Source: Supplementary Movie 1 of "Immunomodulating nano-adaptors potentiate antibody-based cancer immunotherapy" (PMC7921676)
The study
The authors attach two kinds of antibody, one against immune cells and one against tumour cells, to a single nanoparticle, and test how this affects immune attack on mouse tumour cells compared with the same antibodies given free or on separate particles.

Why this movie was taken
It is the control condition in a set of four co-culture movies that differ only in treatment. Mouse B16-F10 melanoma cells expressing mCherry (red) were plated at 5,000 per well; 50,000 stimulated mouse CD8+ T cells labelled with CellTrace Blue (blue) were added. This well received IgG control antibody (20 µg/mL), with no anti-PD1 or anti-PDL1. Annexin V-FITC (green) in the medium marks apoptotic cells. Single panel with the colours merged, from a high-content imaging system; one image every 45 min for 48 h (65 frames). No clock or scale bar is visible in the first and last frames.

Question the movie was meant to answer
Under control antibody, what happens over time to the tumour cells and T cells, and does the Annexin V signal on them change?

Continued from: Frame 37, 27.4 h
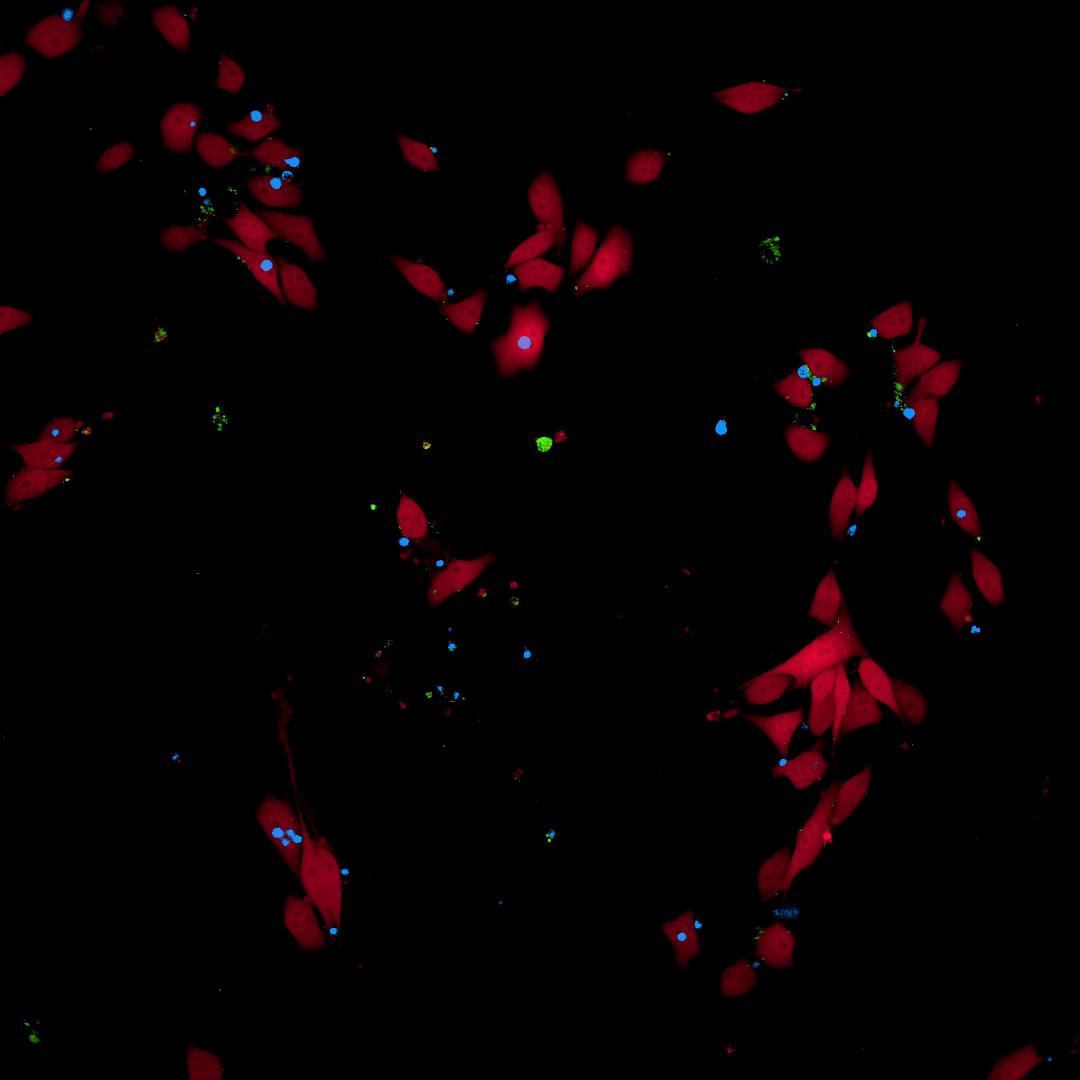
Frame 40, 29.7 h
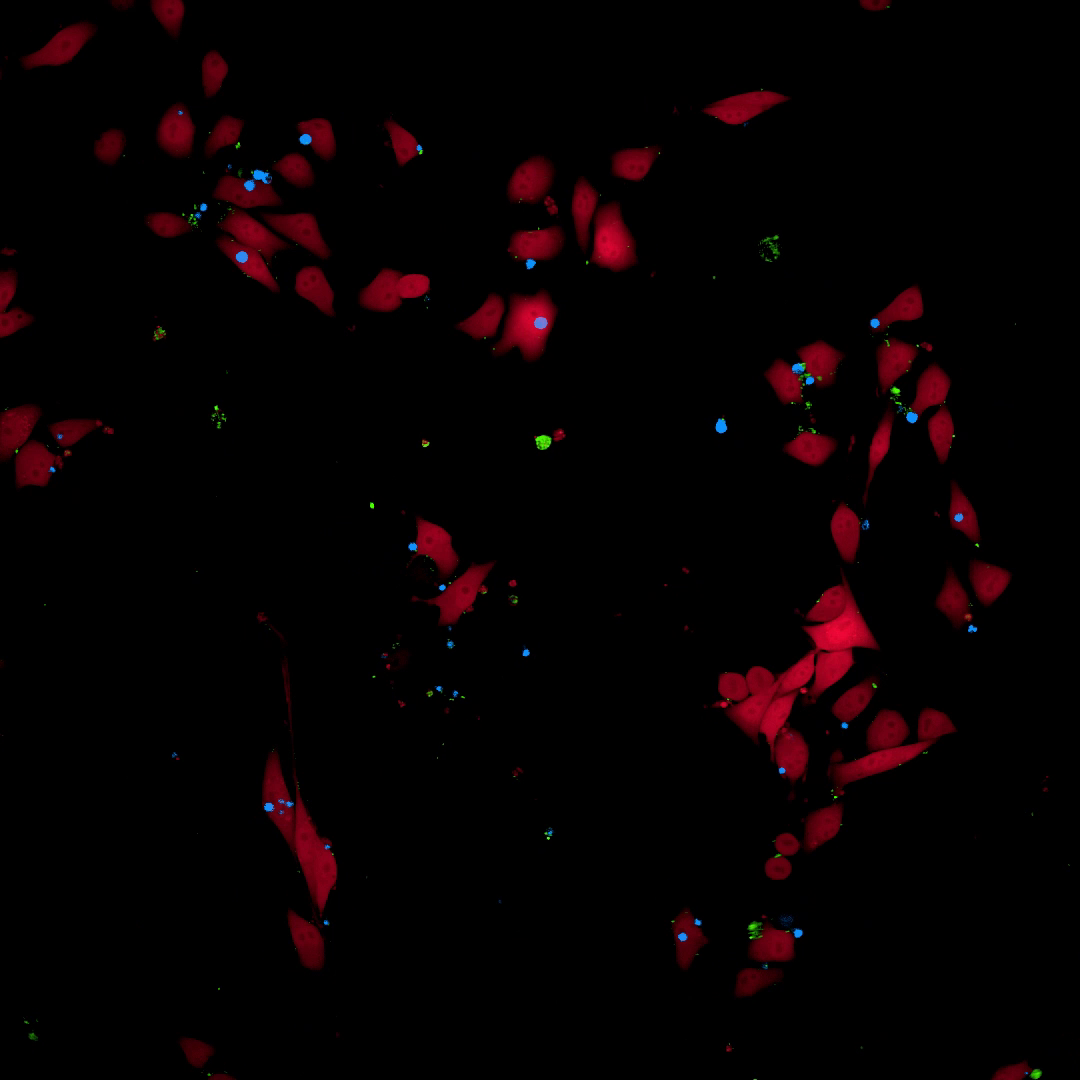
The melanoma is dividing again as well as crawling, and my rough count edges up from sixty-five to about seventy. In the right-hand column, two tumour cells are each replaced between 29.0 and 29.7 h by a pair of small, rounded neighbours, most likely new daughters. So the earlier lull in mitosis was not a lasting arrest. In the upper centre, a cell appears to leave its cluster, stretch across the gap and settle against a neighbour.

Attached CD8+ T cells still cause no visible tumour death, and the overlapping one stays with its intact partner. On the lower-left tumour cell, one T cell stays bright while its companions become small, dim specks, probably fragmenting, though focus or uptake could contribute.

At lower right, an Annexin V patch grows from 28.2 to 29.0 h against one side of an intact tumour cell, while a compact CellTrace-labelled T cell is again visible on the other side from 29.0 h, beside the dim granular body. The compact T cell had therefore not disintegrated; the Annexin V may come from fragments of another cell sticking to the tumour cell. The right-hand T cell flagged at 27.4 h has lost its Annexin V and stays compact.

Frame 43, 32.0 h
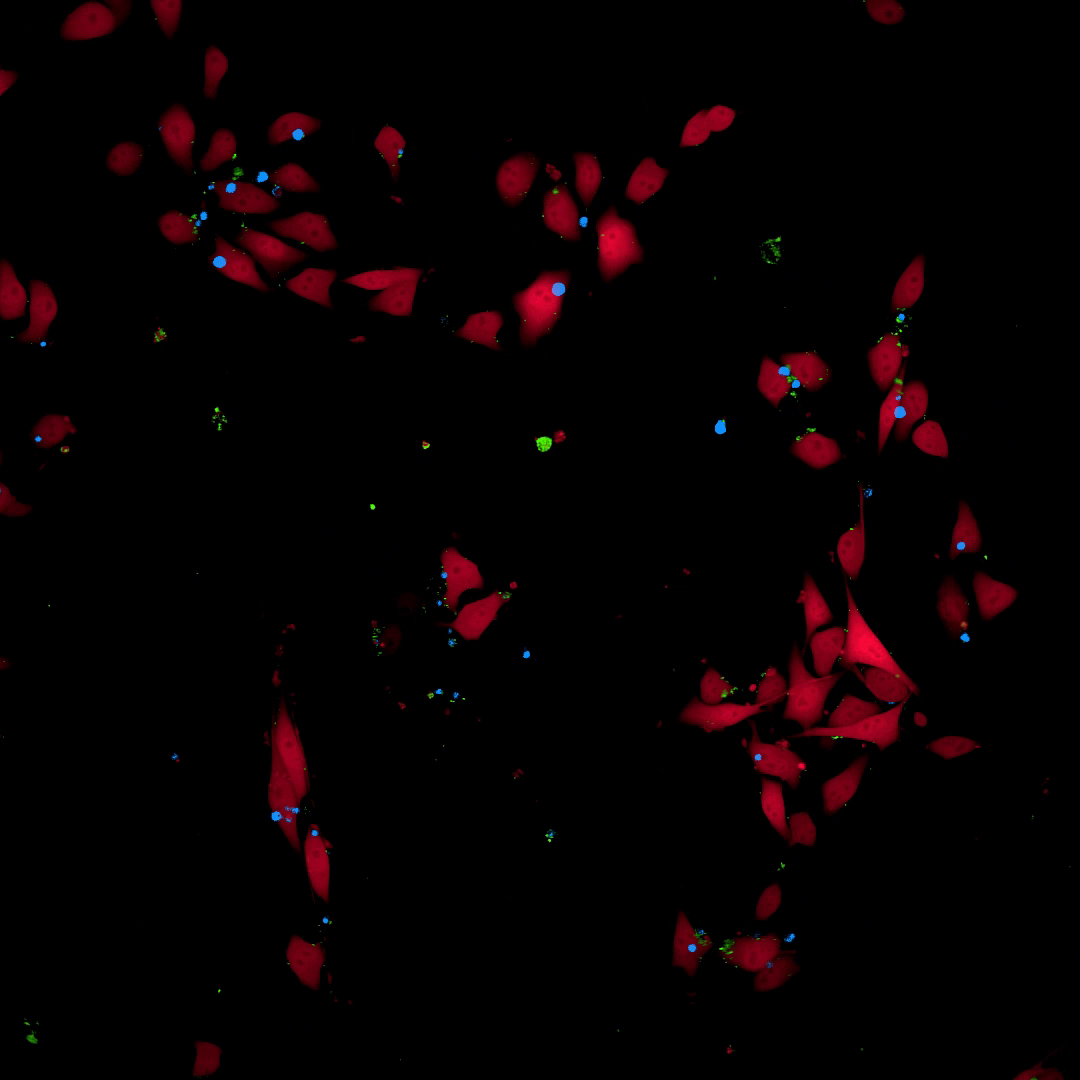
The melanoma is still completing divisions despite its T-cell contacts, holding at about seventy cells by my rough count. The four small cells I called new daughters at 29.7 h spread and separate, supporting that reading. In the upper right, a lone spindle is replaced by two joined, rounded cells by 31.2 h, another probable division. At lower left, two spindles that had overlapped slide apart by 31.2 h, one up and one down, while the long trailing fibre breaks into mCherry beads.

CD8+ T cells look frail while their partners survive. At lower right, one of two T cells on an intact tumour cell turns ragged with Annexin V between 31.2 and 32.0 h. Above the right-hand cluster, another stays compact but lies in a scatter of Annexin V granules. Either could be entering apoptosis, but earlier reversals call for caution. Annexin V granules beside a newly spread daughter shift while it keeps its mCherry, suggesting debris. The overlapping T cell has moved to its partner's margin, favouring surface attachment over engulfment.

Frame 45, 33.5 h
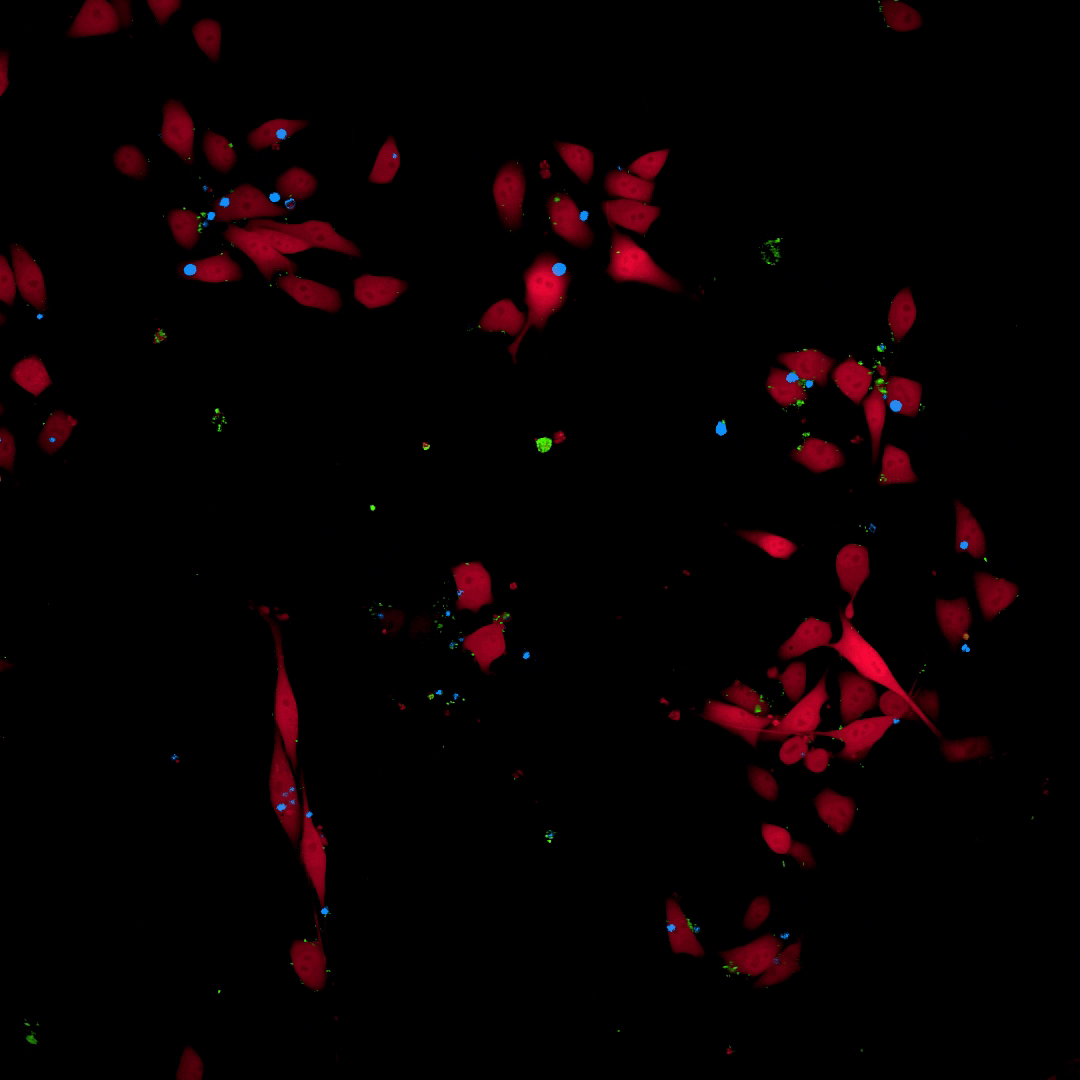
The melanoma keeps crawling and dividing, at roughly 70–75 cells by my count. The probable daughter pair in the upper right moves down into the upper-centre cluster, so the products of division can travel within hours. In the right-hand column, one cell leaves its group and extends a process into open substrate. Just below, a tumour cell that carried a T cell is replaced between 32.8 and 33.5 h by two small, rounded cells, probably daughters; the CellTrace body, already dim at 32.8 h, is now only a faint spot between them.

At lower left, the two overlapping spindles slide apart, and the upper one stretches back along its own beaded trail, possibly guided by material it left behind.

CD8+ T cells still cause no visible tumour death. The upper-centre T cell moves with its partner, again like a passenger. Above the right-hand cluster, the T cell lying among Annexin V granules dims to specks at 33.5 h while the neighbouring tumour cells stay intact. It may be dying, but single-frame fading has reversed before in this movie.

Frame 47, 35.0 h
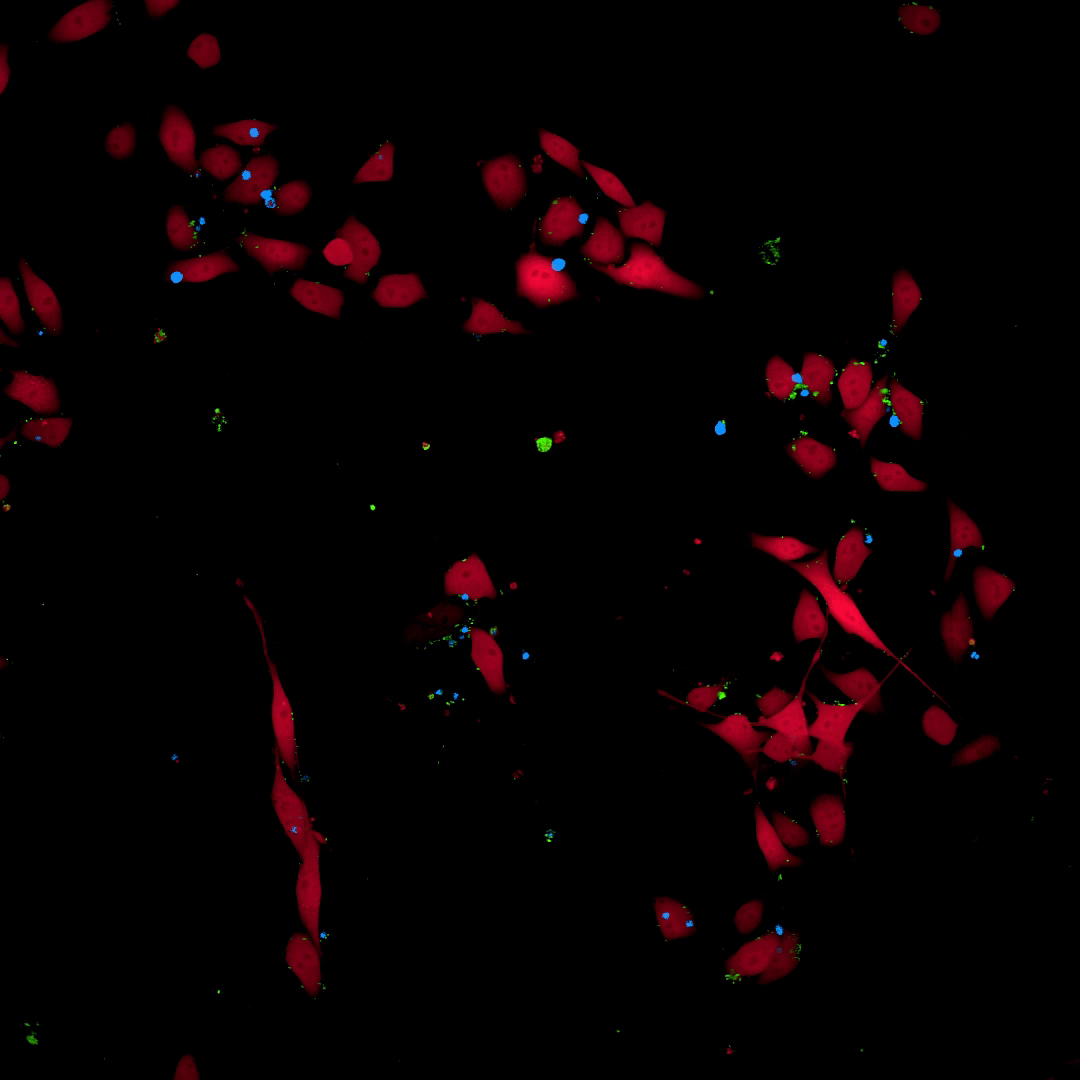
The melanoma stays at roughly 70–75 cells by my count and keeps remodelling its groups. In the right-hand column, the bright spindle crawls up to the lone cell, trailing a long process. Below it, the two small rounded cells lose their round shape by 34.3 h, and flatter cells occupy that area at 35.0 h, supporting the reading that they were daughters. In the upper-left cluster, one cell is now smooth, round and Annexin V-negative, probably entering mitosis rather than dying. In the upper centre, the T-cell-bearing tumour cell retracts its tail and spreads, still intact.

Beside the left-centre pair, two spread cells with only a trace of mCherry lie together. They crawl and show a nucleus, so they are probably living, low-expressing melanoma cells that my counts missed. Annexin V granules and CellTrace fragments collect along their edges, as on brighter tumour cells.

CD8+ T cells on the lower-left chain dwindle: the last bright one becomes small, dim specks by 35.0 h while its tumour partners stay intact, consistent with T-cell death, though focus or uptake could contribute. At lower right, two compact CellTrace bodies sit on the intact tumour cell, now largely free of Annexin V, so the signal at 32.0 h was probably passing debris or reversible exposure.

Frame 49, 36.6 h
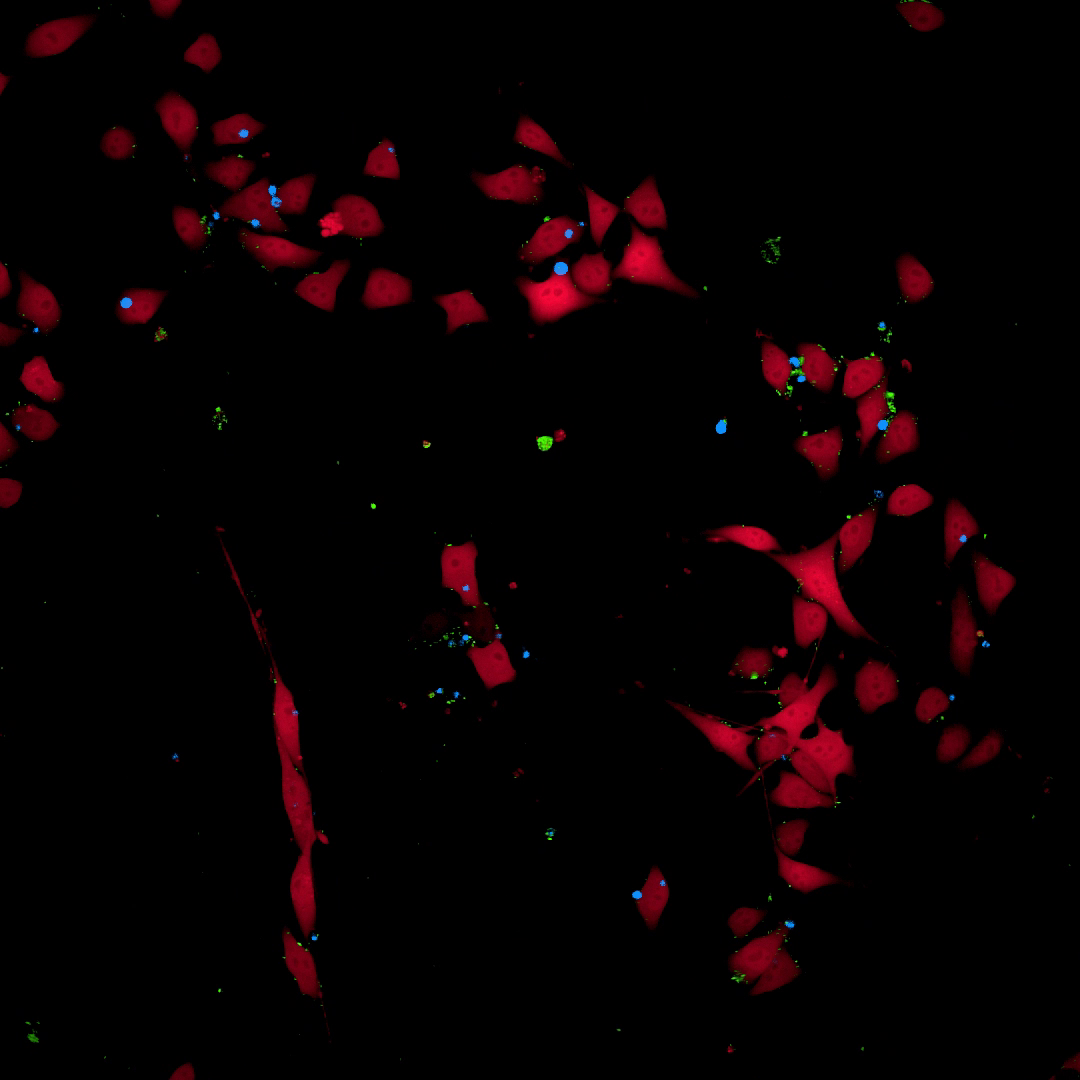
One melanoma cell now appears to be dying, the first likely tumour-cell death I can follow here. In the upper-left cluster, the smooth round cell I took to be entering mitosis becomes angular at 35.8 h, then contracts by 36.6 h into a bright, lobed mCherry body, with no daughter pair. That reading now looks wrong: the lobes suggest apoptotic blebbing, though blebbing during an abnormal division remains possible. Annexin V is not evident on it and no CellTrace-labelled T cell visibly touches it, so T-cell killing is unproven; spontaneous death or an earlier hit could explain it. In a treated well of the same study, dying melanoma cells also round into bright mCherry lobes before Annexin V covers them, so its absence here does not argue against death.

The rest of the melanoma stays intact at roughly 70–75 cells and keeps crawling. In the right-hand column, the bright spindle shortens its trailing process and spreads. A tumour cell leaves the upper-left cluster carrying its T cell, again like a passenger. A right-hand T cell turns dim and granular again, as it was near 32 h, after looking compact at 35.8 h; this flicker is more likely focus or shape change than disintegration.

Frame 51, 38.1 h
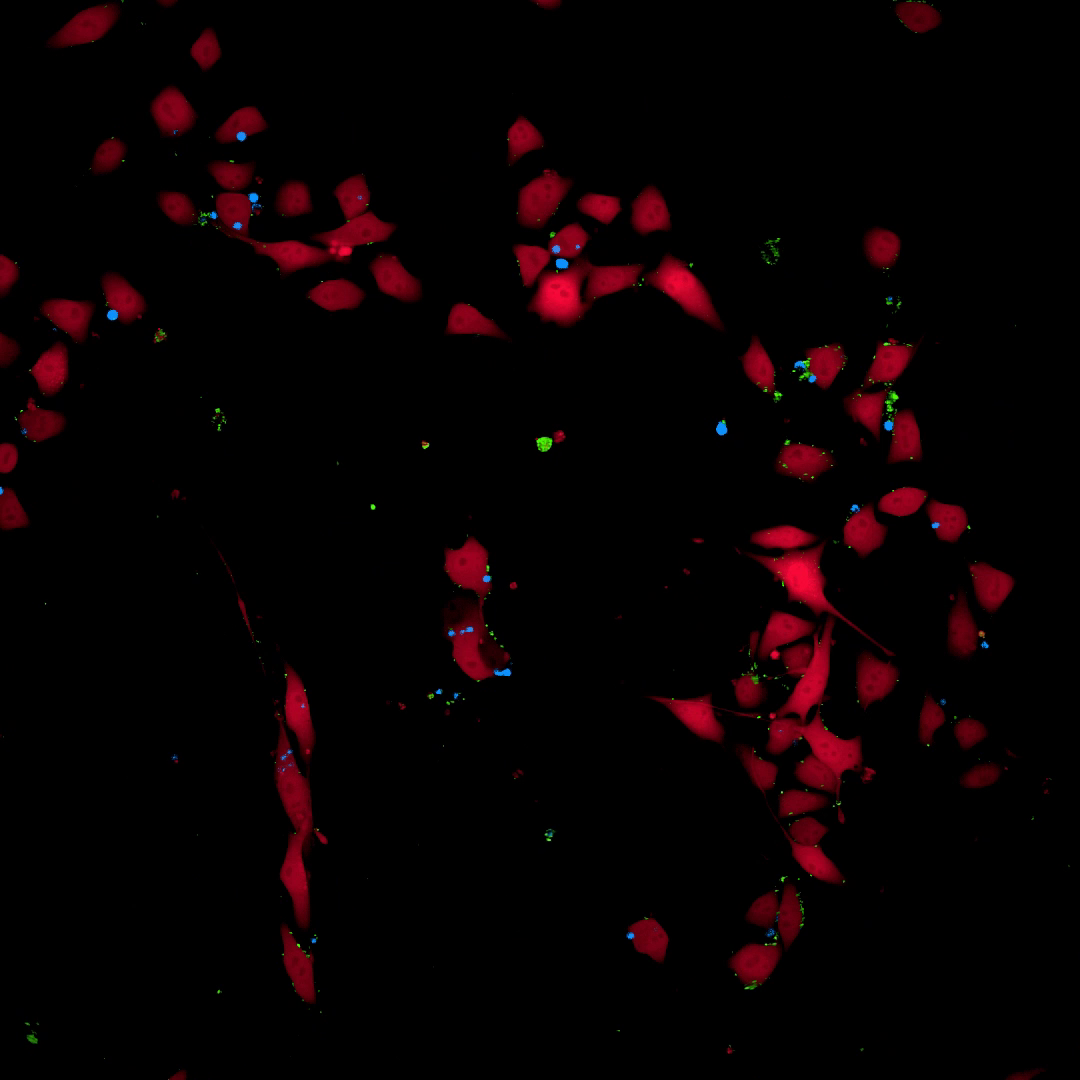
The probable tumour-cell death in the upper-left cluster is confirmed as far as shape can show: the lobed body separates into rounded mCherry beads by 37.3 h, with no daughters, and fewer bright beads remain against a living neighbour at 38.1 h. That favours apoptotic fragmentation, with the neighbour perhaps holding or engulfing the pieces. Annexin V is still not evident there, and no T cell is visibly attached, so the cause stays unknown.

Elsewhere the melanoma still thrives, at roughly 75 cells. In the upper centre, a tumour cell carrying CellTrace-labelled bodies is replaced between 37.3 and 38.1 h by two smaller neighbours, probably daughters, so T-cell contact does not prevent division. In the right-hand column, one bright cell elongates upward to bridge two groups. At lower left, the top spindle withdraws, leaving its trailing strand behind.

In the centre, bright and low-mCherry tumour cells crawl onto CellTrace bodies that had lain motionless since early in the movie, and these bodies are now displaced and stay at the cells' margins. Tumour cells therefore sweep up old T-cell remnants, so a CellTrace body or Annexin V granule at a cell's edge need not mark an attack. Above the right-hand cluster, one T cell dims again among Annexin V granules, possibly dying.

